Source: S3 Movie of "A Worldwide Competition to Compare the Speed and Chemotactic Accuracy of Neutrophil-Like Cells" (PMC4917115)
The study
Teams submitted engineered or drug-treated Dictyostelium and HL60 cells to race through microfluidic mazes towards a chemoattractant; the authors tracked the cells and compared speed and choice of path.

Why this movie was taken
It shows one HL60 entry (Team 4), human neutrophil-like cells differentiated with DMSO and overexpressing the regulatory light chain of myosin II, meant to raise contractility and speed. A separate movie shows control HL60 cells. Single panel: brightfield (grey) with fluorescently labelled cells in green (CellTracker Green per the caption; the Methods mention Hoechst for HL60). Cells are loaded on the left; the maze of narrow orthogonal channels is in the middle; on the right, four straight channels lead to the chemoattractant reservoir (10 nM fMLP). Medium contained fibronectin; 37 °C. Images about every 5 min; printed clock 00:00 to 02:52, which must be hours:minutes although the caption says minutes. Scale bar 100 µm.

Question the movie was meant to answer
Do these cells enter and cross the maze, by what paths, and how fast?

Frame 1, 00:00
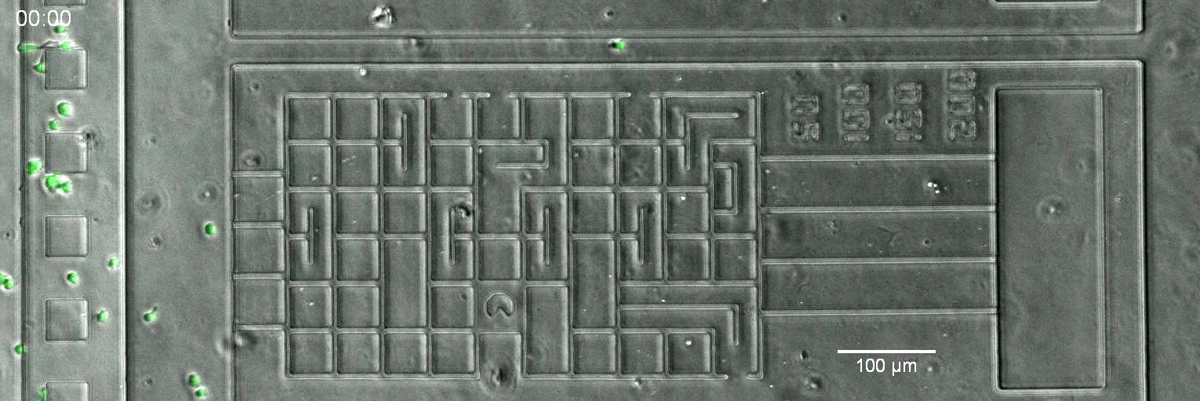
These HL60 cells have been differentiated with DMSO into neutrophil-like cells, which crawl toward formyl peptides such as fMLP. In neutrophils, fMLP binds formyl peptide receptors coupled to Gi. Rac and Arp2/3 then drive branched actin at the front, while RhoA and ROCK promote phosphorylation of the myosin II regulatory light chain, so the rear contracts and lets go. Extra light chain is meant to strengthen that contraction, which should matter most where a cell must squeeze its body and nucleus through a narrow channel. Too much could instead suppress the front or hold the cell round, so a gain in speed is not guaranteed.

The maze offers four entrances, branching routes and dead ends, then four straight channels to the fMLP reservoir. It therefore tests both motility and how well cells read the gradient at junctions.

At the start, no labelled cell is visible inside the maze. Most sit in the loading channel, singly or in small clumps, and are largely rounded, as expected of cells not yet strongly polarised. A few already lie between the loading channel and the entrances, one with a small protrusion that may be an early pseudopod or a tail. Loading flow could have put them there, so their position does not yet show chemotaxis.

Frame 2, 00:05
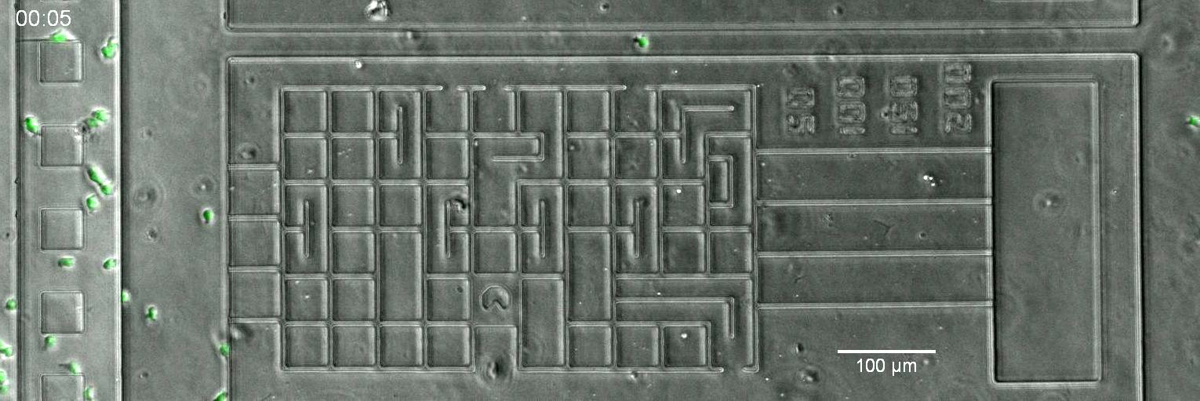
The cells are starting to redistribute toward the maze. Several in the loading channel now lie on its maze-facing side. If the nearest clumps are the same cells, they moved some 40-50 µm in five minutes, or 8-10 µm/min, a plausible crawling speed for HL60 cells. One clump now includes an elongated cell, consistent with polarisation into an actin-rich front and a myosin II-driven rear, although its neighbours remain compact.

This could be early chemotaxis to fMLP reaching the loading channel. Residual flow or undirected crawling could also contribute, and identities are uncertain across a five-minute gap. Flow does not carry all cells equally: the one just outside the entrances hardly moved relative to the walls and stayed round, so it may be adherent but not yet polarised. A cell in the side passage above the maze advanced about 30 µm, bypassing the maze. No labelled cell has entered the maze.

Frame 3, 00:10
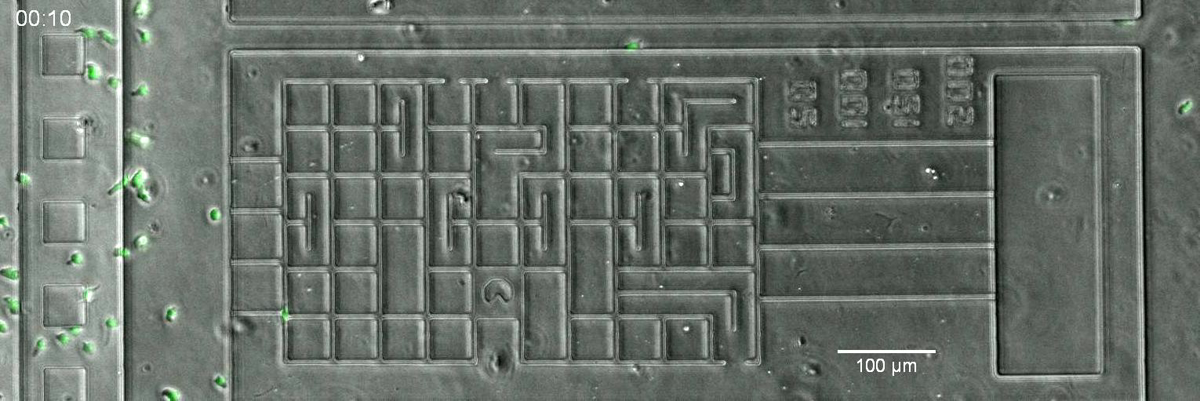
The first labelled cell has entered the maze, through the lowest entrance, and has reached the first junction. If it is the cell that sat just below that entrance at 00:05, it travelled about 80 µm, or roughly 16 µm/min: fast, but plausible for HL60 cells.

Many others have crossed from the loading channel into the space before the entrances, several in step along its length, as expected if fMLP is now guiding them. Some have become long and thin, one straddling the channel edge with a narrow body trailing behind. This fits polarisation, with actin pushing the front and myosin II probably retracting the rear; the long tail suggests that release still lags in some cells despite the extra light chain.

Uniform flow now explains less: relative to the walls, the cell in the side passage slipped back about 10-15 µm, while the round cell near the entrances barely moved. Responsiveness clearly varies among cells. Without the control, none of this can be credited to the light chain.

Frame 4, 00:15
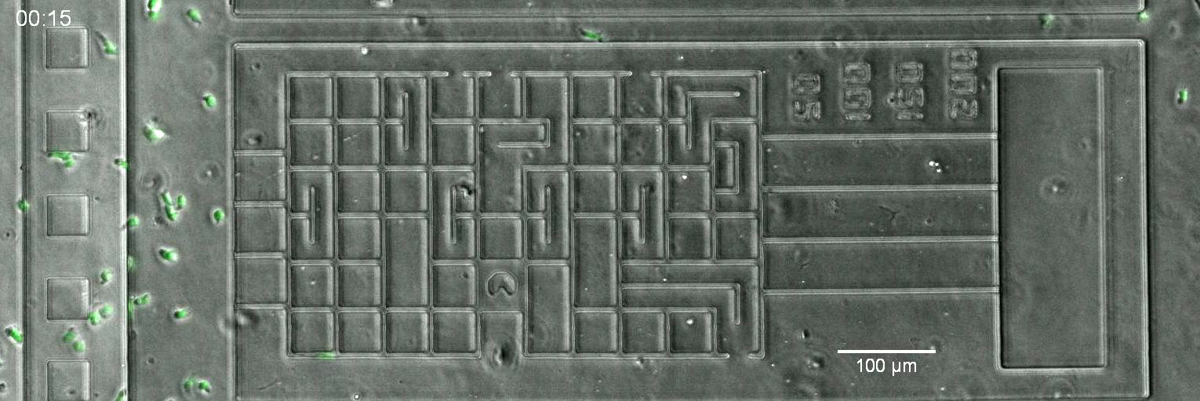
The lead cell is persisting through the maze instead of stalling at its first junction. If it is the only labelled cell inside, it has turned sideways into the outermost lane and then toward the reservoir, now lying stretched along that channel. The shortest route is about 85 µm, or 17 µm/min, matching its earlier pace. Such steady movement around corners suggests a stable actin front, with myosin II probably helping the rear follow. The turn was not seen, and one choice cannot show accurate gradient reading.

Behind it, more cells have left the loading channel, at uneven speeds. A small cluster advanced roughly 30 µm, one upper cell perhaps 60 µm, while the round cell near the entrances barely moved. No second cell has entered.

The side-passage cell, now elongated, moved back another 45 µm or so. Two backward steps while other cells advance could mean crawling in a weak or different gradient, or local flow in that passage; two steps cannot show whether it has settled on a direction.

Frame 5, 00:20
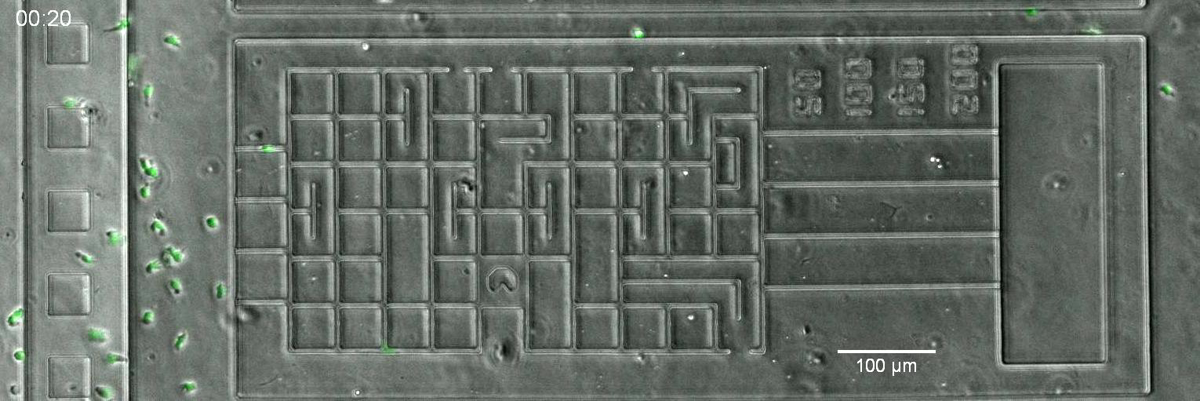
A second HL60 cell has entered the maze through the uppermost entrance, so entry is not confined to one route. If it is the cell that lay above and behind that entrance at 00:15, it covered about 80 µm, or 16 µm/min, similar to the lead cell's entry. The lead cell has stayed in the outermost lane, advancing some 65 µm (13 µm/min) to the next junction. This fits a persistent actin front with the rear, probably driven by myosin II, keeping up.

Behind them, more cells have gathered outside the loading channel, many still compact. One appears to have advanced 45 µm toward the lowest entrance, whereas the round cell shifted about 14 µm away from the maze, so guidance still varies among cells.

The side-passage cell, if the same one, has gone forward again by about 45 µm, regaining nearly all it lost. Reversing, weakly guided crawling or fluctuating local flow would explain this better than steady chemotaxis in either direction.

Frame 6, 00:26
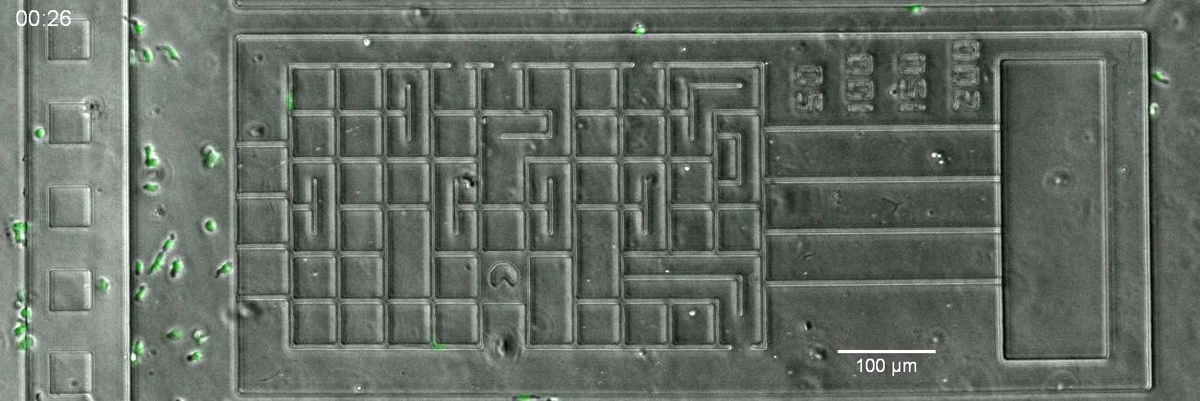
Both cells inside the maze keep crawling, but no third has entered. The second cell, if it is the same one, has left its entrance channel and turned sideways past a branch leading toward the reservoir, covering about 65 µm (roughly 11 µm/min). That detour suggests that persistence, or an fMLP gradient still weak here, outweighed direct guidance at this junction. The lead cell advanced about 50 µm (around 9 µm/min) to the next junction, slower than before. It now looks bent at the corner, perhaps because its actin front is testing the branch while the rear catches up.

Outside, several cells are elongated, some with narrow tails, consistent with front-rear polarity and a myosin II-driven rear that has not fully retracted. A small clump now lies closer to the uppermost entrance, but its origin is uncertain. The nearby round cell barely moved, and the side-passage cell was nearly stationary. Cells also collected at the loading channel's far edge, so recruitment toward this maze remains uneven.

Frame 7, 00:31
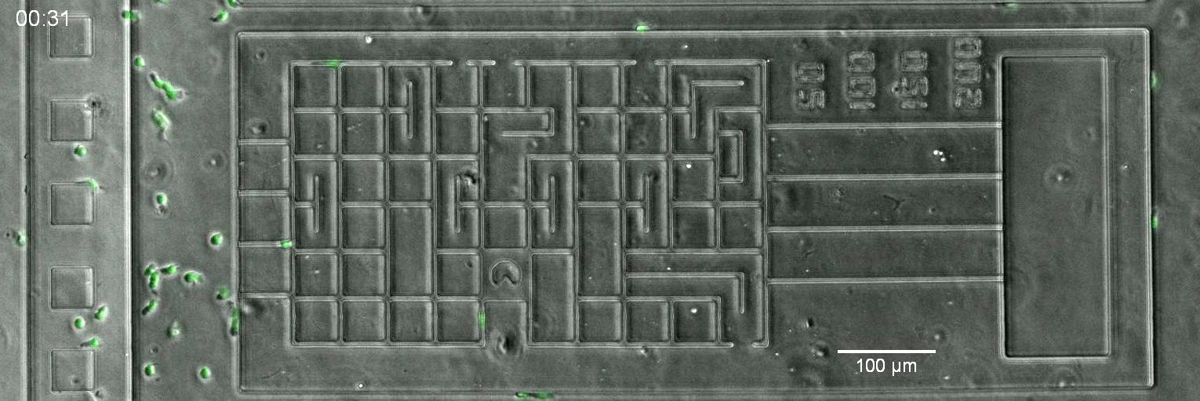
A third HL60 cell has entered the maze, through the third entrance from the top. The tailed cell outside is its likeliest source: it would have travelled 70-90 µm, or 14-18 µm/min, matching the earlier entries.

The second cell has rounded the upper corner and now lies stretched along the outer lane toward the reservoir, having covered about 85 µm (17 µm/min). The lead cell passed the branch where it had bent and turned inward at the next junction, covering about 70 µm (14 µm/min), so its slowing was brief. The outer lane appears to end there, so walls may have dictated this turn rather than fMLP. Recovery after a bend fits a rebuilt actin front and a rear that still contracts and releases, probably through myosin II.

Cells have also left the loading channel's far edge; several now lie among its pillars, one bent around a corner with a trailing tail. Recruitment is therefore broadening, although the round cell has only drifted sideways.

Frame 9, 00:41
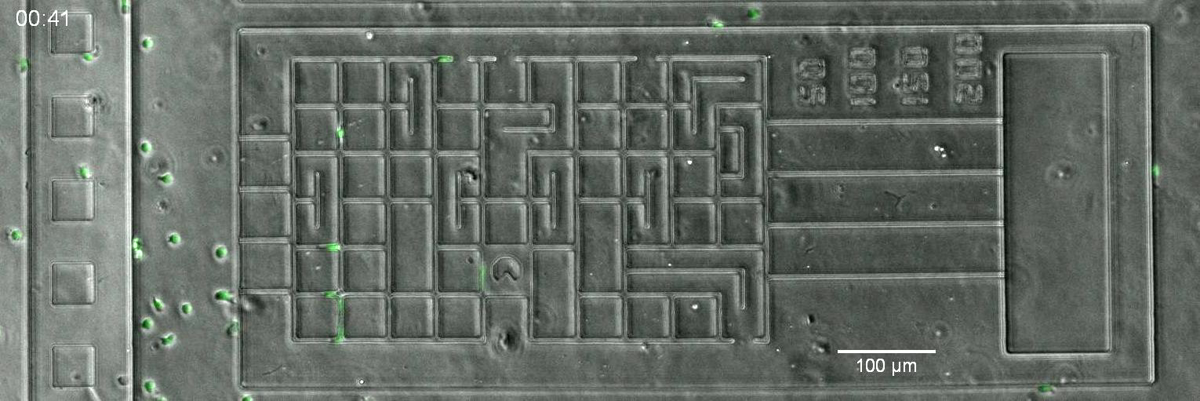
Entry is now accelerating: about six labelled HL60 cells occupy the maze, up from three, the newcomers apparently using the lower two entrances. Several reached the same crosswise lane within minutes, then separated: one went up it, probably covering about 115 µm in five minutes (23 µm/min), while a stretched cell lies in the lower segment. Both moves are sideways to the reservoir, so persistence, channel geometry or local fMLP changed by other cells may be shaping these choices.

The second cell kept straight along the upper outer lane at about 11 µm/min. The lead cell slowed to roughly 4 µm/min. It extended into a branch toward the reservoir, then withdrew and entered the channel continuing inward. Probably two actin fronts competed until one won. In HL60 cells at channel forks, myosin gathers at the losing front only after the choice is made (PMC10150694), so extra light chain might speed that withdrawal, but this movie cannot show it.

Outside, the clumps have largely dispersed, while the round cell remains near the entrances.

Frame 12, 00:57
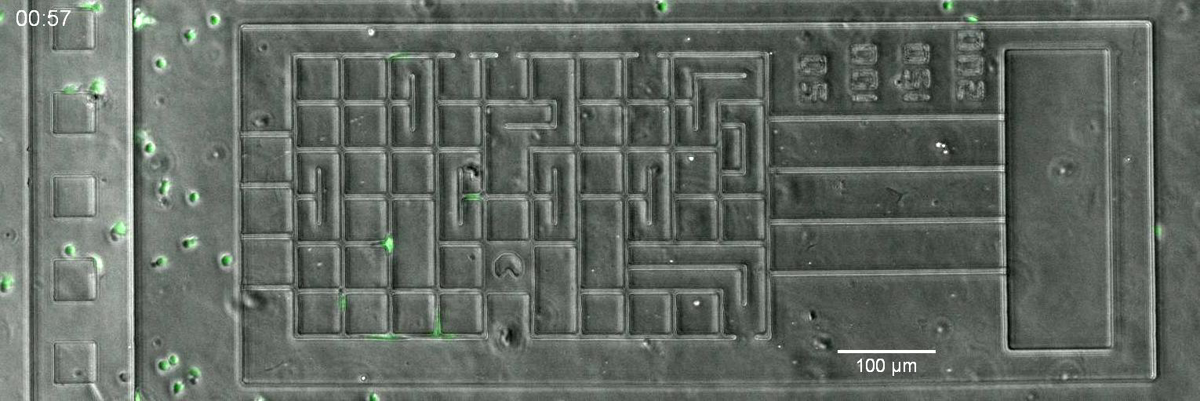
The HL60 cells are still crawling, but their leading edge has not advanced. The original lead cell most likely turned back, since no labelled cell lies beyond its 00:41 position and one appeared about 70 µm behind it within minutes; its identity is then lost. The second cell now leads: it left what looks like a dead-end stub of the upper lane, turned inward, and sped up from 8-9 to about 17 µm/min as it turned toward the reservoir, a little under halfway across the maze. Such reversals show motility without reliable guidance. Both outer lanes are interrupted near this depth, so walls force some turns; a shallow fMLP gradient, or one altered by other cells, could add to the hesitation.

Followers spread through both outer lanes and the inner branches. In the lower maze, a stretched, forked cell, or two meeting, occupies a junction, so traffic may now affect choices. Some cells still enter, while new, partly elongated cells reach the loading channel. The round cell outside has only crept about 12 µm along the wall since 00:41, still unpolarised; slow or delayed responsiveness is likelier than a settled failure to respond.

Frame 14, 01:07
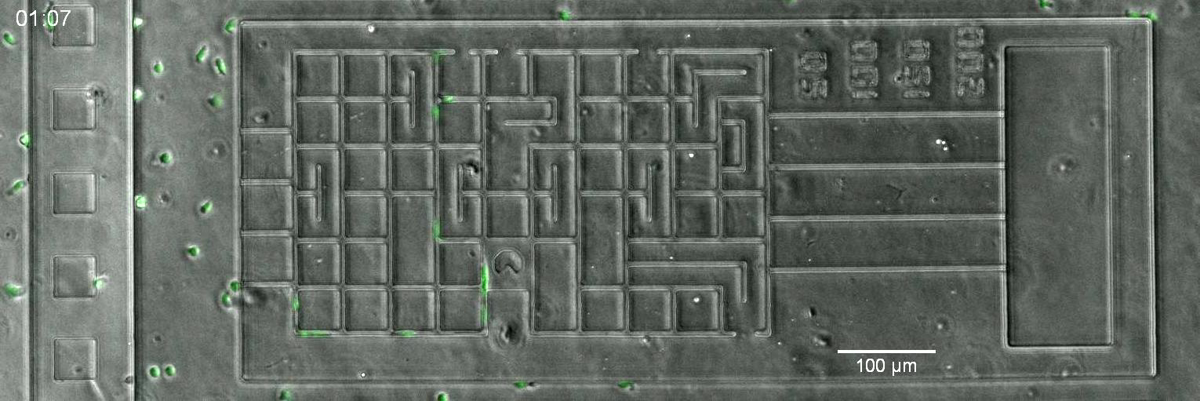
The HL60 cells are moving at speed without gaining ground: the maze population rises from about six to nine, but the front stays roughly 40% across. The former leader probably went sideways and then doubled back, and the upper-lane cell turned inward after probing its stub. Below, the forked shape was probably two cells meeting. One then seems to have covered about 100 µm in five minutes (20 µm/min), and two stretched cells now share one crosswise channel. Contractile, well-polarised cells can evidently circulate when fMLP guidance is weak; breaks in the outer lanes and shallow or cell-modified gradients are my guesses.

Recruitment continues through the lowest entrance, where one cell squeezed in and two more wait outside. The round cell that had crept along the outer wall has left its post and reached or entered this entrance, so its response was slow rather than absent. The loading channel between the pillars has thinned out. In the upper bypass, one cell retreated at about 10 µm/min while others seem to advance, arguing against a single uniform flow.

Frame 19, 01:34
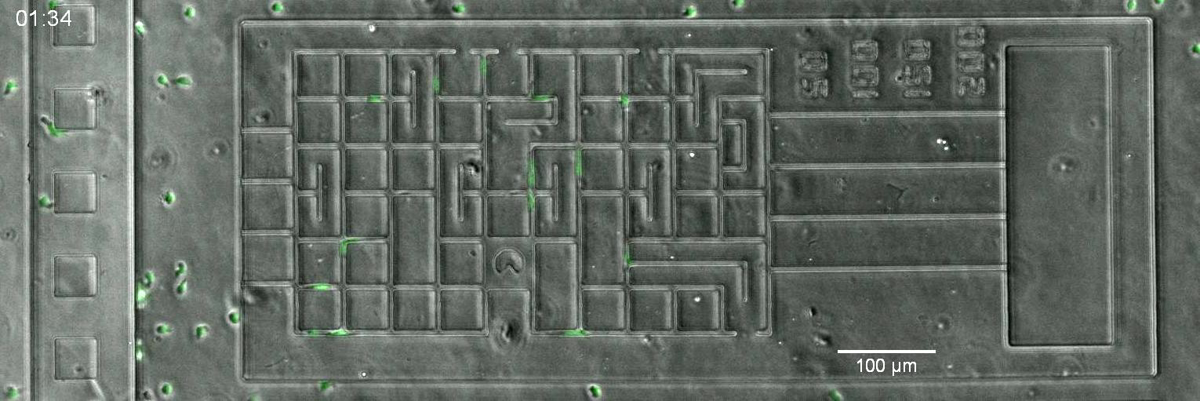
The HL60 cells have broken their stall: the leading edge moves from about 40% to 70% of the way across, along at least three routes. The fastest upper cell, if followed correctly, turned through several corners and covered about 110 µm in five minutes (22 µm/min), then slipped back some 25 µm at a junction. A central cell advanced more slowly but steadily. In the lower maze the probable leader reached a similar depth, doubled back about 50 µm, then came forward again.

Net progress despite reversals fits a biased search: actin fronts probably re-form when blocked, fMLP favours the forward choice, and myosin II pulls the body round each corner. Undirected exploration with steady crowding from behind could contribute. The earlier circling was therefore a delay, not lasting loss of guidance.

Labelled cells in the maze rise to about 13, with entries no longer confined to the lowest entrance. A fresh group gathers at the loading channel's edge, so supply continues. None has reached the straight channels.

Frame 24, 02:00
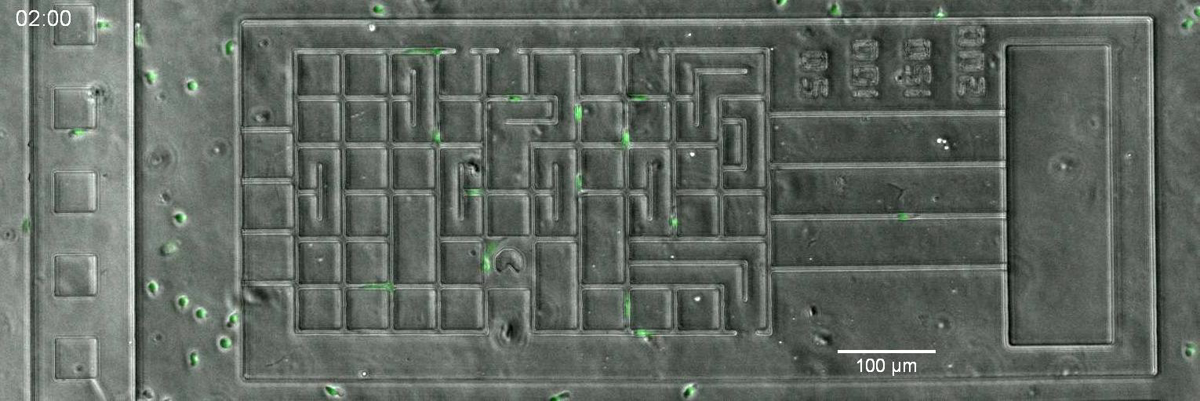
The maze has now been crossed: the first HL60 cell left it and ran almost to the reservoir. If this was the lower leader, it took several corners at 21-25 µm/min, slowed around the exit by the lowest straight channel at 01:44-01:49, then covered about 225 µm by 01:55, over 40 µm/min. Without junctions, probably no competing actin fronts have to be resolved and myosin II only keeps the rear moving.

Arrival was probably not completed. That channel is now empty and no labelled cell is in the reservoir, but one lies midway along the third channel, its thin tail trailing on the reservoir side. It is most likely the same cell looping back: a return of about 175 µm in five minutes (33 µm/min) would suffice, whereas a newcomer from the deepest maze position at 01:55 would have needed about 50 µm/min and the opposite polarity. A second finisher is not excluded. Running away from the source suggests that confinement and persistence, more than fMLP, set direction here.

About 13 cells remain in the maze, mostly past the early columns, the deepest near 80%. Outside, rounded cells slide together along the wall at only about 3 µm/min without entering the nearby lowest entrance, suggesting weak guidance or slow flow there.

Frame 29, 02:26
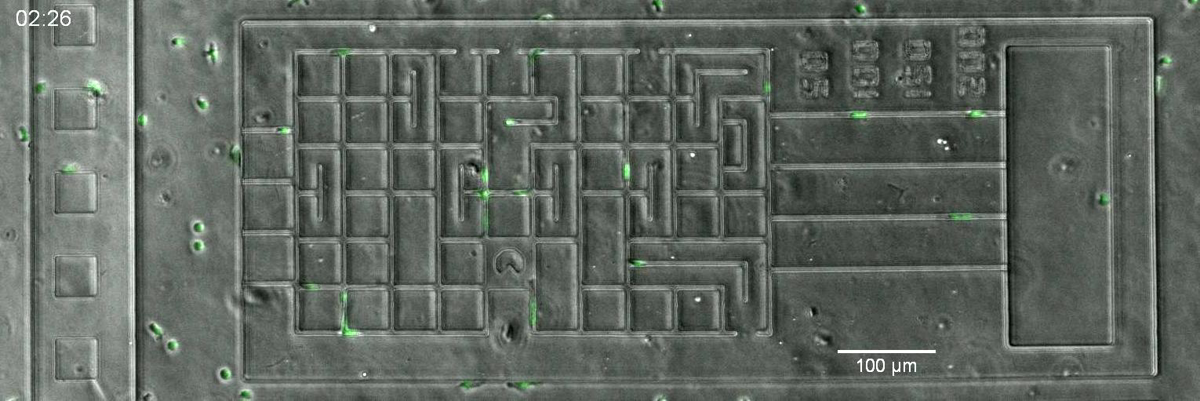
The HL60 cells are now finishing the race: one is clearly in the fMLP reservoir and three more occupy the straight channels. By 02:05 the third channel and reservoir were both empty, so the cell seen there at 02:00 had probably run back toward the maze; it may be the one at the start of the lowest channel. That cell was near the far end by 02:10 and in the reservoir by 02:15. It covered about 230 µm in five minutes (45 µm/min), so the high speed in straight channels is repeatable. Another covered about 200 µm of the third channel, then stalled just short of the end, perhaps because the gradient flattens there. Two now follow each other along the top channel.

The cell in the reservoir first moved at about 15 µm/min, then rounded and slowed to about 3 µm/min beside the far wall, consistent with lost confinement and directional cue near the source.

At the lowest entrance, part of the crowd that had been sliding past has now gone in. One cell became star-shaped at a four-way junction, probably with competing actin fronts; a cell then stretched down one branch, suggesting the other arms were retracted, perhaps by myosin II. About 13 cells remain inside, several clustered mid-maze.

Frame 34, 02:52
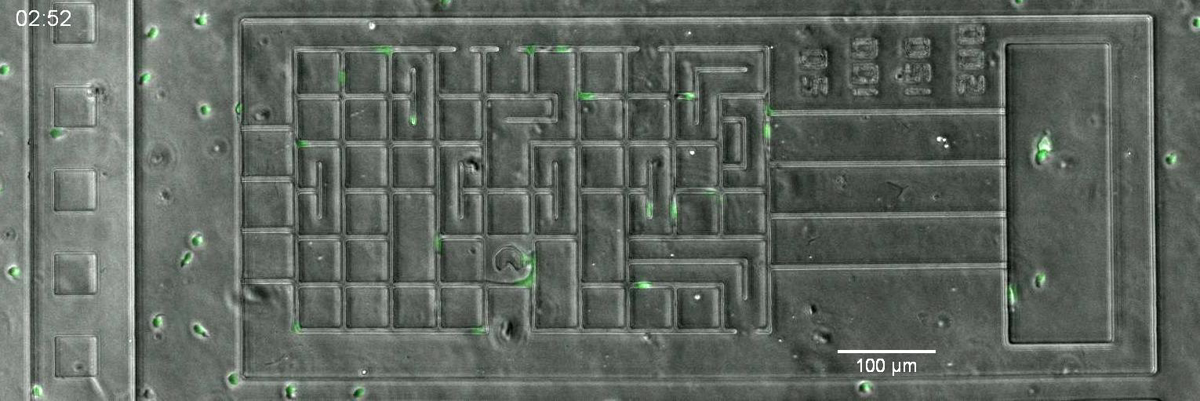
The HL60 cells now shuttle between maze and fMLP reservoir instead of only finishing. The three cells in the straight channels at 02:26 had apparently reached the reservoir by 02:31, so the third-channel stall was only a pause. By 02:36 three cells were again in the channels, while the reservoir count fell from about four to two and too few maze cells lay within reach of the exits. At least two had therefore probably come back out. In the lowest channel one cell, its tail pointing to the reservoir, then ran back to the maze exit, while others moved forward into the reservoir at about 25-33 µm/min. Persistence in confinement apparently outlasts the cue, perhaps because the gradient is flat near the source. By 02:52 the channels are empty, although one or two stretched cells wait near the top exit.

In the reservoir some cells hug the wall or round up, and one, if followed correctly, moved at 5-9 µm/min. The first arrival, however, ran about 145 µm along the far wall between 02:26 and 02:31 (28 µm/min), so losing confinement does not always slow them. Four or five remain there.

Some 16-18 cells still search the maze at all depths. This entry crosses by several routes, quickly when straight but with inefficient junction choices and incomplete retention at the source; crediting the extra light chain requires the control.

